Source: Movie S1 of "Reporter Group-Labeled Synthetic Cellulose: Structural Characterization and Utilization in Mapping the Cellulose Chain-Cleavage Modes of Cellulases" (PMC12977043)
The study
The authors make short cellulose chains (about 4-10 glucose units) carrying a p-nitrophenyl label at the reducing end. The chains assemble into a crystalline, insoluble solid made of nanoscale sheets, which is used to test how cellulose-degrading enzymes cut.

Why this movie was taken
To watch the solid directly during exposure to Cel7A, a processive cellobiohydrolase from the fungus Trichoderma reesei. There are no cells and no fluorescence. Cellulose aggregates on mica are imaged by tapping-mode atomic force microscopy in acetate buffer, pH 5.0. Reference images were recorded before enzyme addition; the movie does not mark when enzyme was added. Single panel; the colour bar is in volts (114 V), so this appears to be the amplitude channel, which emphasises edges rather than giving height. Printed clock (apparently h:min:s) 00:00:00 to 02:44:26, 133 frames. Scale bar 200 nm; the scanned area is smaller in the last frame than in the first.

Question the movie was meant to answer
Does the shape or extent of the cellulose aggregates change during enzyme exposure, and if so where and how?

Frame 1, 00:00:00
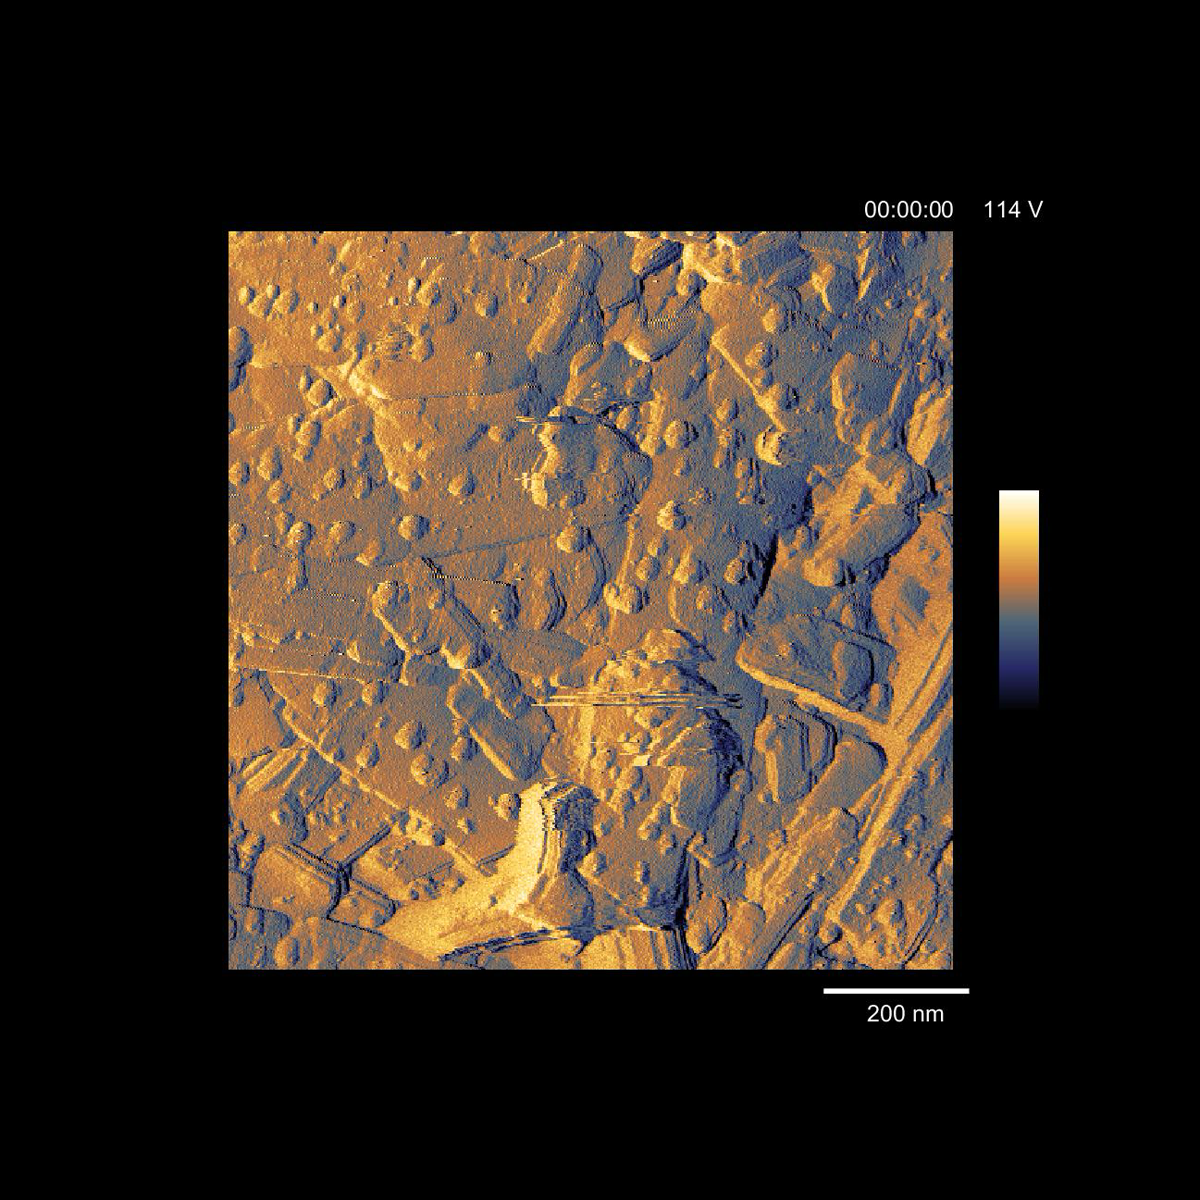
Short cellulose chains, each capped at its reducing end with p-nitrophenyl, have self-assembled here into a layered solid on mica. In related enzymatically made cellulose, chains of this length pack antiparallel as cellulose II and stand roughly upright in sheets a few nanometres thick. If that holds here, both broad faces present chain ends, while the rims expose chain sides.

Cel7A normally binds such a solid, threads a chain end, preferentially the reducing one, into its tunnel-shaped active site and releases mainly cellobiose as it advances. With chains this short, each run can last only a few cuts. The experiment asks whether this erodes the solid, and whether loss starts at rims, faces or defects.

For now the solid looks intact: broad, smooth platelets overlap with straight, angular borders, and closely spaced parallel steps at several edges suggest stacked sheets. Rounded bodies about 20–40 nm wide dot the faces. They are probably small cellulose particles or other adsorbed material; most look too large for single Cel7A molecules, although tip broadening limits that argument. Streaks across the tall central aggregate may mean loosely held material or poor tip tracking. Amplitude contrast reveals edges but not thickness, and enzyme presence cannot be judged, so this arrangement serves as the starting point.

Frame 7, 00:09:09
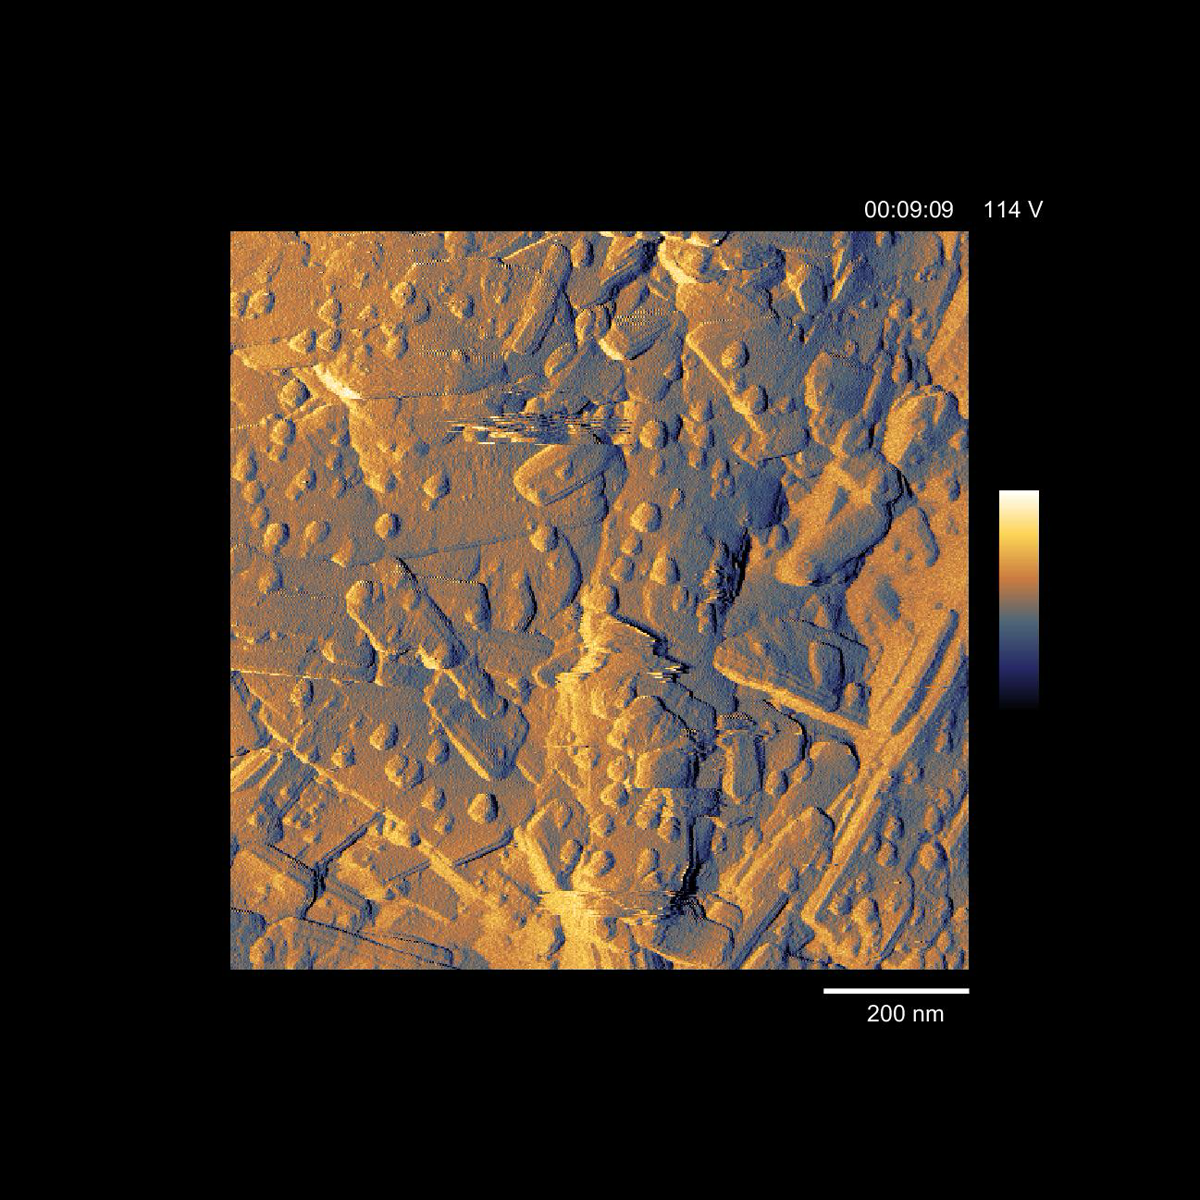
The solid is losing or shifting its loosely held pieces, while the firmly seated sheets stay intact. The tall upright body below the central aggregate narrows by about 3 min and is largely gone by 4:23, uncovering platelets beneath. The central aggregate changes outline from scan to scan, and the stepped stack beside it is rearranged into smaller blocks. Higher up, a streaky, ill-defined mass gives way to a clean-edged platelet. Elsewhere, broad sheets and long straight ribbons keep their borders, apart from a slight drift of the whole field.

Loss of such a large body between scans about a minute apart fits detachment, collapse or pushing by the tip better than chain-by-chain digestion, which should make rims retreat gradually. Cel7A could have weakened contacts first, but enzyme presence is still unknown. Most rounded bodies hold their positions, which argues against their being enzymes moving processively and favours firmly attached material.

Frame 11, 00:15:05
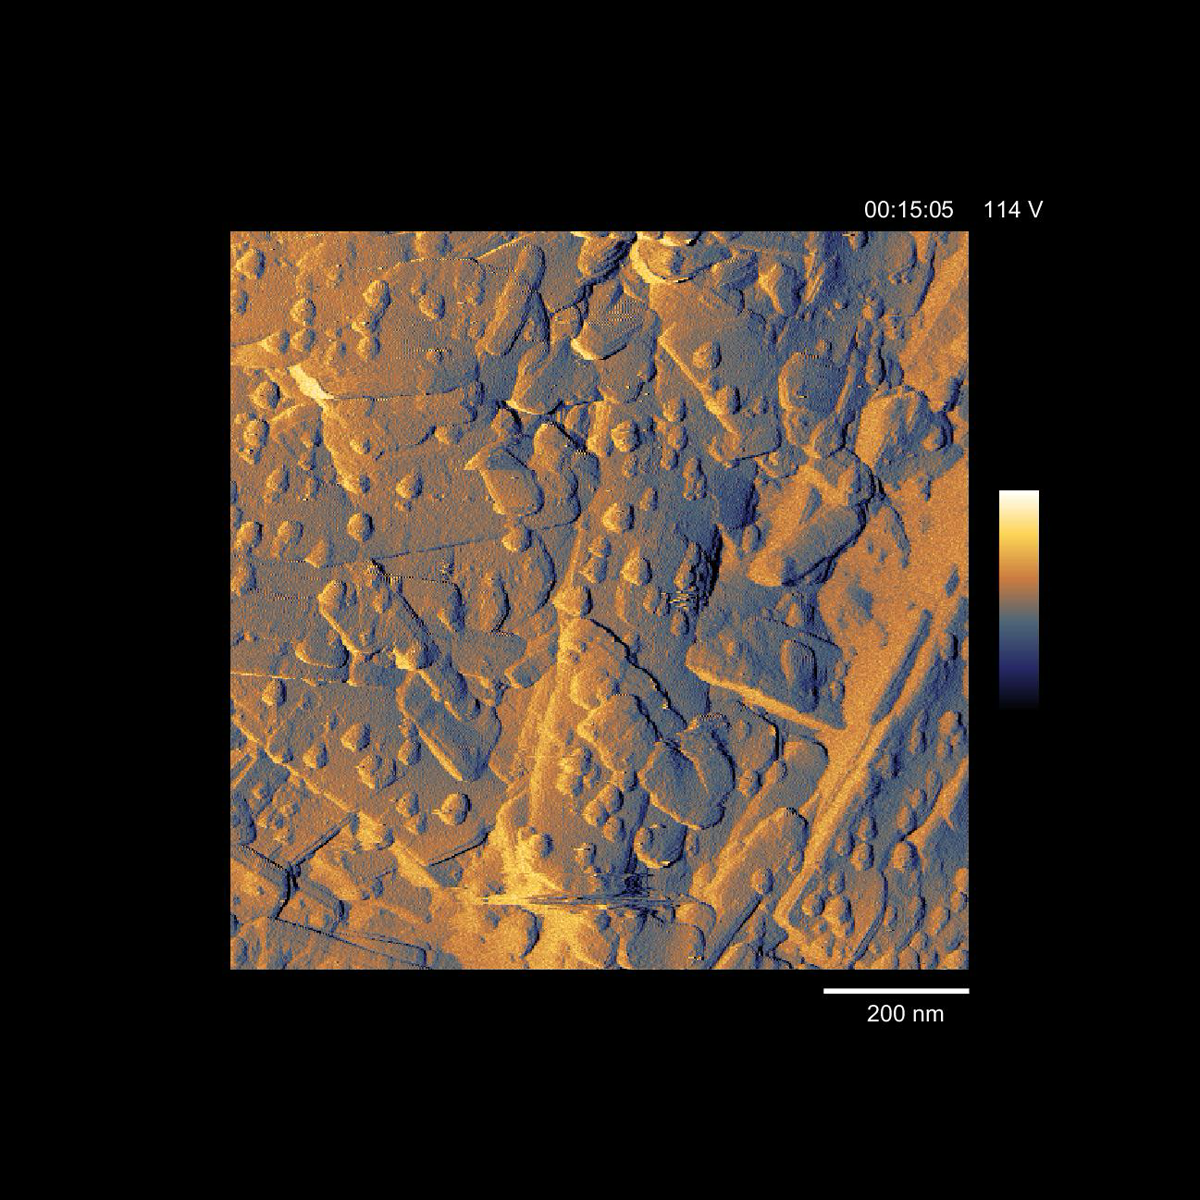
The weakly anchored pieces keep rearranging, while the sheets bound into the solid show no clear loss. A loose platelet above the central aggregate is cut off abruptly partway through the 10:20 scan, stands in a new orientation by 11:31, and has shifted again by 15:05. The streaky zone beside it settles into clean-edged blocks, consistent with material that had been moving under the tip. Such jumps suggest pivoting or sliding on a few contacts, probably driven by the tip, and the platelet's changed outline cannot be read as digestion.

On the central aggregate's flank, a broad lobed body is resolved from 10:20 and then shifts only modestly. The "smaller blocks" noted at 9:09 were therefore probably partly a body caught moving mid-scan, not lasting fragments.

The large sheets and long ribbons keep their borders apart from a common drift of roughly 40 nm. If Cel7A is already present, its cutting has not visibly eroded these rims; if not, this is the baseline mobility against which later loss must be judged.

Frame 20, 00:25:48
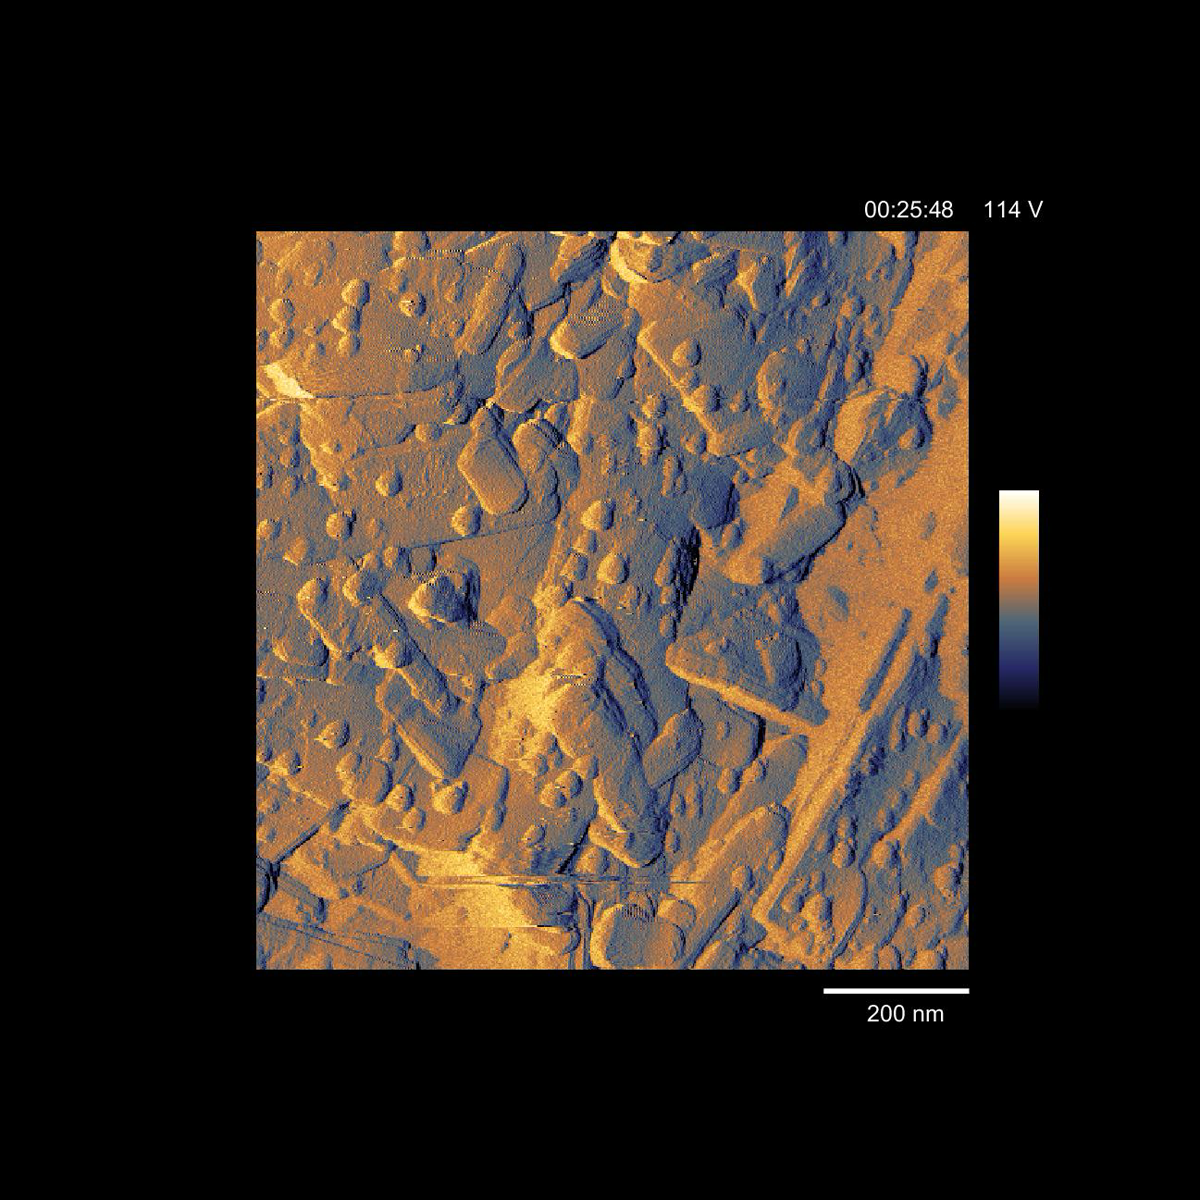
The tall central aggregate is coming apart mechanically, and its pieces are changing place rather than simply vanishing. The lobed body on its flank is replaced between 17:28 and 18:39 by an elongated one draped down the same side, which then stays. A stepped block appears at the foot of the opposite flank at 18:39 and is gone by the next scan. That flank's ridged lower part recedes after about 22 min, and a sheet with a clear edge lies there by 25:48.

On the neighbouring platelet, material is dragged through as streaks at 22:13, is ragged at 24:36 and sits as a lump roughly 90 nm wide at 25:48. It is probably a displaced cellulose fragment, so local loss cannot be counted as digestion. The loose platelet above the aggregate reorients by about 17–18 min, then holds.

Tip forces probably drive these jumps; Cel7A loosening contacts remains possible but unshown. Large sheets, ribbons and most rounded bodies persist without clear rim erosion; the strip lost at the side is lost view, not lost cellulose.

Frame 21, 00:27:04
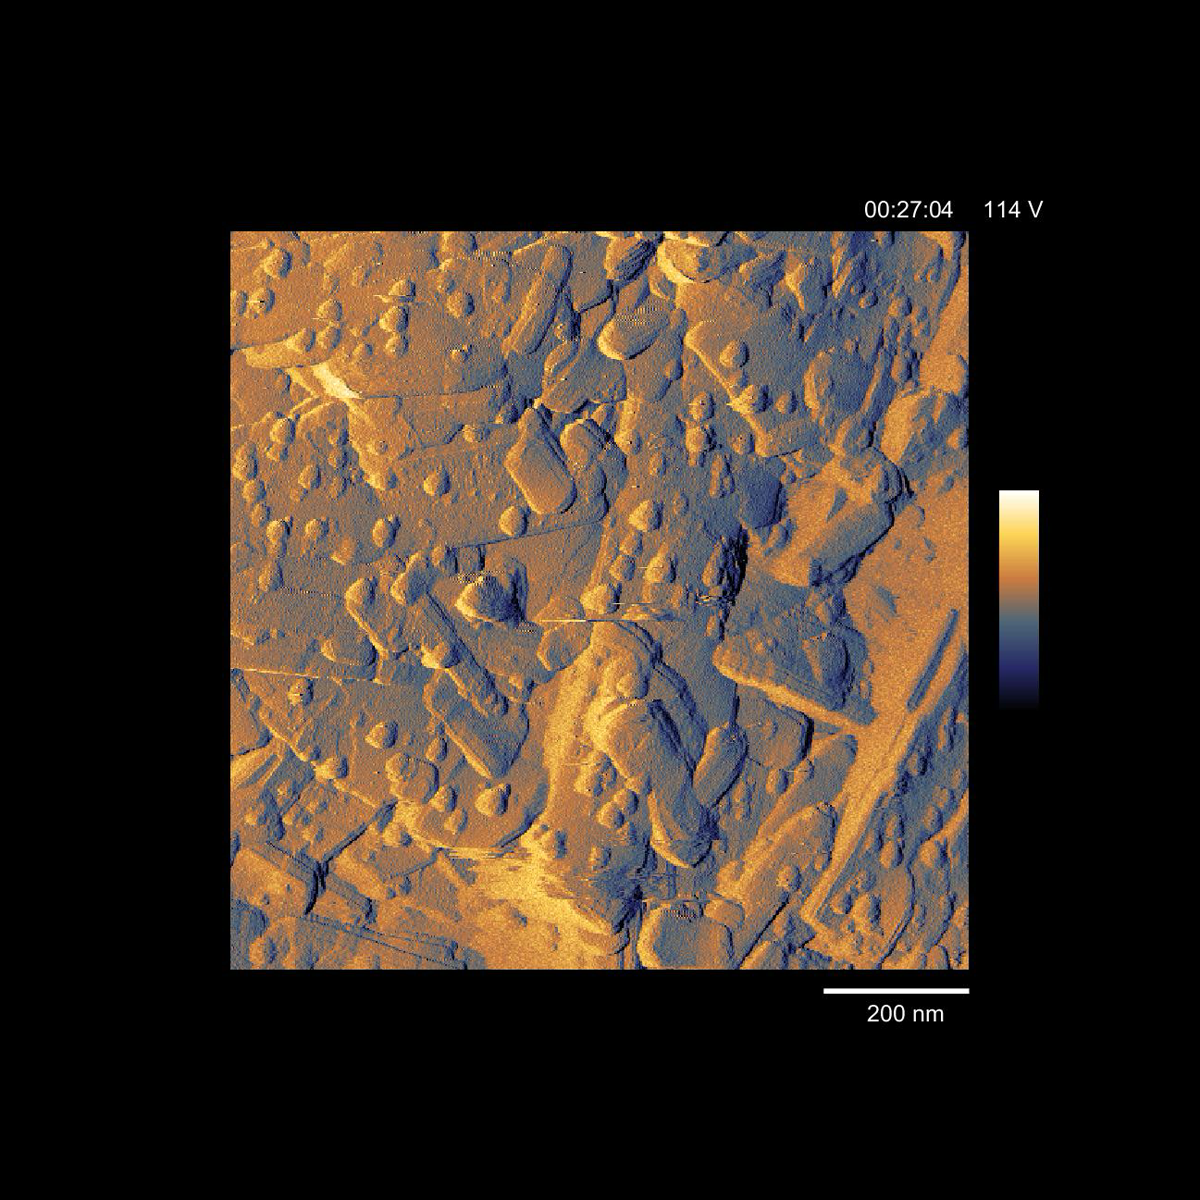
The solid's mobile zone is still the foot and flank of the central aggregate, while the material around it stays locked in place. The elongated body draped on that flank now shows a distinct rounded upper end where it had blended into the aggregate, so it, or material covering it, has probably shifted. On the opposite flank, the border of the adjoining sheet goes from angular to smoothly curved, beside a longer, narrower slope. This is a rim change worth following, but cover being displaced or the sheet settling could explain it as well as cutting by Cel7A. Streaks persist at the aggregate's foot, so material there is probably still being moved by the tip.

The lump left on the neighbouring platelet keeps its place and shape, which supports a fragment that has lodged. Other sheets, ribbons and most rounded bodies simply share a drift of about 60 nm; platelets at the newly scanned margin have come into view, not grown.

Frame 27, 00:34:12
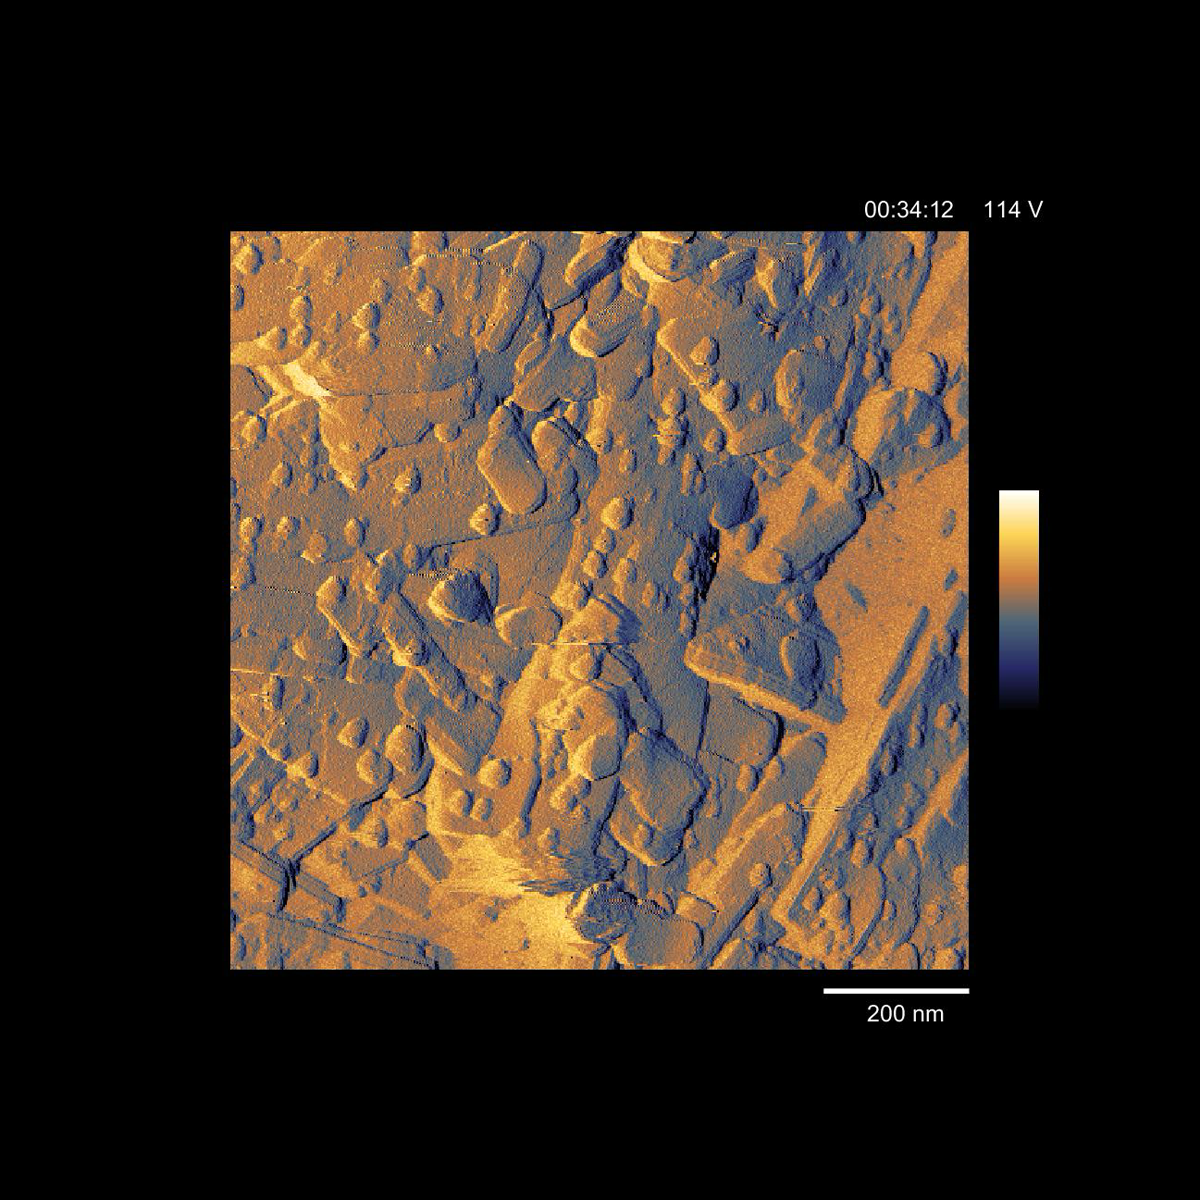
The central aggregate has gone through its fastest rearrangement so far, and again its pieces swing, slide and settle rather than wearing down. By 28:15 the draped body has swung outward, over the place of the small oval body beside it; by 29:26 it has turned back and the oval is no longer visible there, displaced or buried. Heavy streaking through the aggregate's middle at 30:38 and 31:49 marks material moving under the tip. A broad, angular plate then emerges from 31:49 onward, overlapping an angular end that has held since 29:26. The "elongated body" was therefore perhaps a composite of stacked sheets that slipped apart.

The curved rim noted at 27:04 has already given way to a straighter border, which favours shifting cover over progressive cutting. Reversals within minutes suggest tip forces acting on weak contacts, whether or not Cel7A loosened them. The lodged lump, ribbons and surrounding sheets hold, sharing a drift of roughly 40 nm, without clear rim retreat.

